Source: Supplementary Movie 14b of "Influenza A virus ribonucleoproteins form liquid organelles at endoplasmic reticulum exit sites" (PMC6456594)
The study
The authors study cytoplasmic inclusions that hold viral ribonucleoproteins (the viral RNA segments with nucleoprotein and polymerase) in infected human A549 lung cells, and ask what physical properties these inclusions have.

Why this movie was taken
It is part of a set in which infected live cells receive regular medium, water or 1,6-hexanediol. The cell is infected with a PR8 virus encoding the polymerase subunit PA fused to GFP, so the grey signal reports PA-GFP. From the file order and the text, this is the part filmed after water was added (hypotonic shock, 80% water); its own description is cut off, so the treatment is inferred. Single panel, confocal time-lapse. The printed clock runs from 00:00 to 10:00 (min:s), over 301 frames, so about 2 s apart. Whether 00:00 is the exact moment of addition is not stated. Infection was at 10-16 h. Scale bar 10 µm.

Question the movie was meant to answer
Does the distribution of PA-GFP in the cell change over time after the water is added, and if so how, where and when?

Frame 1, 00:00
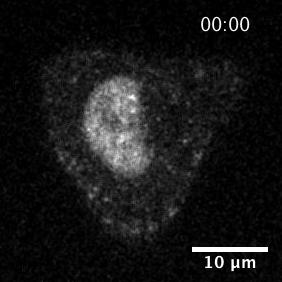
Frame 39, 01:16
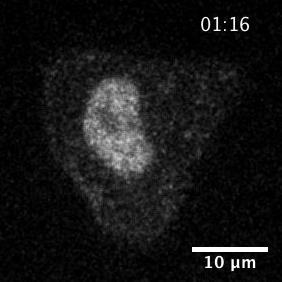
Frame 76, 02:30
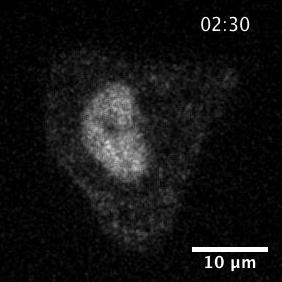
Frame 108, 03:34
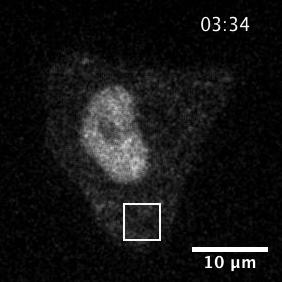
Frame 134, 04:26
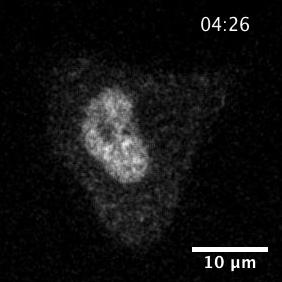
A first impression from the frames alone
Cytoplasmic PA-GFP inclusions disperse to haze, then re-cluster weakly without a medium change. Frames: small puncta at 00:00 fade by about 01:16, haze is smoothest around 02:20-03:20, and small clusters return from 04:48 and most clearly at 07:40-08:50. They never reach the size of the inclusions in the companion movie. Knowledge: condensates held by weak contacts dissolve on dilution, and MxA condensates in A549 cells can reassemble spontaneously in hypotonic medium (cited in the notes). Inference: vRNP inclusions behave like a dilution-sensitive liquid, and cell volume adaptation lets them partly condense again. Return under continuing stress is the less expected half. Pausing vRNP-carrying vesicles in a single section could look similar.

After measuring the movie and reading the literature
Flu inclusions dissolve in water, then partly return
In 2 of 2 water-treated cells filmed, the clusters holding influenza genome segments melt into haze within minutes and then small, weaker clusters come back with no visible return to normal medium; why they come back was not tested.

The tests that would decide this cannot be run here: z-stacks, a volume dye, Rab11 labelling and FRAP. Fixed-cell data also lean against a strong general return: 4.5-7.1% of cells have inclusions after 10 min in water, and Supplementary Fig. 2 shows diffuse NP then. What follows rests on 2 of 2 filmed cells.

Influenza genome segments gather in liquid-like cytoplasmic clusters that dissolve when the medium is diluted. The first reader saw them dissolve and weakly return without a medium change. Both halves are in the pixels. I measured structure that persists from frame to frame, so noise cancels. In the same cell it is 0.29-0.30 before water, 0.19 as 14b opens, 0.11-0.12 at 02:20-03:20 and 0.16-0.17 after 08:00. Reproducible spots follow the same course, and absolute amplitude rises against bleaching. The tip cluster builds, changes shape and goes over about 80 s.

Movie 11, another cell with another reporter, repeats it: 0.33, then 0.11, then 0.22 by 14.5 min. Neither of 2 medium controls shows loss and return, and 1 hexanediol cell shows loss only. Movie 10, however, shows that the measure can rise without water when the field changes.

Focus was the main rival. Blurring late 14b frames can mimic some trough frames, and edge sharpness correlates weakly with structure. But blocks matched for nuclear sharpness still differ, 0.108 against 0.152-0.163, and in Movie 11 blur explains about a third of the rise. A plane shift that spares the nucleus remains possible. I put partial re-condensation at about 70% and paused vesicles at about 20%.

The cause is untested. In 14b nuclear brightness dips and recovers with the clusters and the outlines shrink, as volume recovery predicts. Movie 11 shows no such change. So the volume idea is supported in 1 of 2 cells.

The paper reports recovery only after medium is restored. Fig. 3b shows a returned cluster at 8'34'' without comment, and Fig. 3a stops at 10'14'', before most of the return in Movie 11.

The nearest known result is rabies Negri bodies, which vanish and reform in 10-15 min in five-fold diluted medium. MxA condensates in A549 cells do the same, linked to volume decrease in oral cells. I found no report for influenza inclusions, in title and abstract searches plus the papers opened. What is new is one more member of a known class.

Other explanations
1. Focus or plane change as the whole cause of the return: about 12%. For: blurring late 14b frames can mimic some trough blocks (241-250 blurred to edge 11.26 gives 0.125; frame 81 is 11.30, 0.119); Movie 11 nuclear sharpness rises 0.126 -> 0.148 with the return. Against: focus-matched pairs above; Movie 11 late frames blurred to trough sharpness (0.126-0.130) still give 0.154-0.184 against 0.106-0.125 at the trough, so blur accounts for about a third of its rise. A plane shift that keeps the nucleus sharp is not excluded without z-stacks.
2. Paused Rab11 vesicles carrying vRNPs, not re-condensed inclusions: about 20%. Late Movie 11 puncta are strongest at margins (0.11 -> 0.28; interior 0.095 -> 0.19), which fits either. Not testable here.
3. Shrinking outline crowding the spots in 14b: signal is divided by mean, and spot amplitude rises 7.6 -> 11-14, so not enough alone.
4. Bleaching, noise, repeated frames: rejected.
5. Evaporation or mixing in the bath: not testable.

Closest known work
PMC5498545 (opened), nearest: rabies Negri bodies in medium diluted 5 times disappear and reform at intermediate size in 10-15 min. Same dilution and sequence; different virus and cells. PMC9655878 (opened): MxA condensates in A549 cells disassemble in 1-3 min and reassemble spontaneously in 7-15 min at one-fourth to one-half tonicity; at 40-50 mOsm dispersal persisted. PMC11011872 (opened): oral cells, 4-7 min, linked to regulated volume decrease by inhibitors and a crowding reporter. PMC10154025 (opened): influenza inclusions, 30 min of 80% water, fixed cells, dissolve 'as expected', which speaks against full return. PMC10607852 and PMC10695400 (opened): no return found. Left as new: only that influenza inclusions do it too.

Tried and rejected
13b: rounded cell with an unstable nuclear mask; granularity fluctuates 0.13-0.17 without a loss-and-return. Movie 10: granularity goes 0.40 -> 0.63 -> 0.48 with no water, while the field and mask change, so the measure can rise for other reasons; used only to show no dissolution. Vacuole-like holes, which precede MxA return, sought in Movie 11: dark area 4-9%, no clear rise just before the return, not supported. Cell-edge width failed in 14a (nan) and was not used. Blurring 14a to the 14b edge leaves 0.26-0.30 against 0.18 seen, so the first loss is not focus. Still missing: z-stacks, volume dye, Rab11 and NP labels, FRAP, more cells.

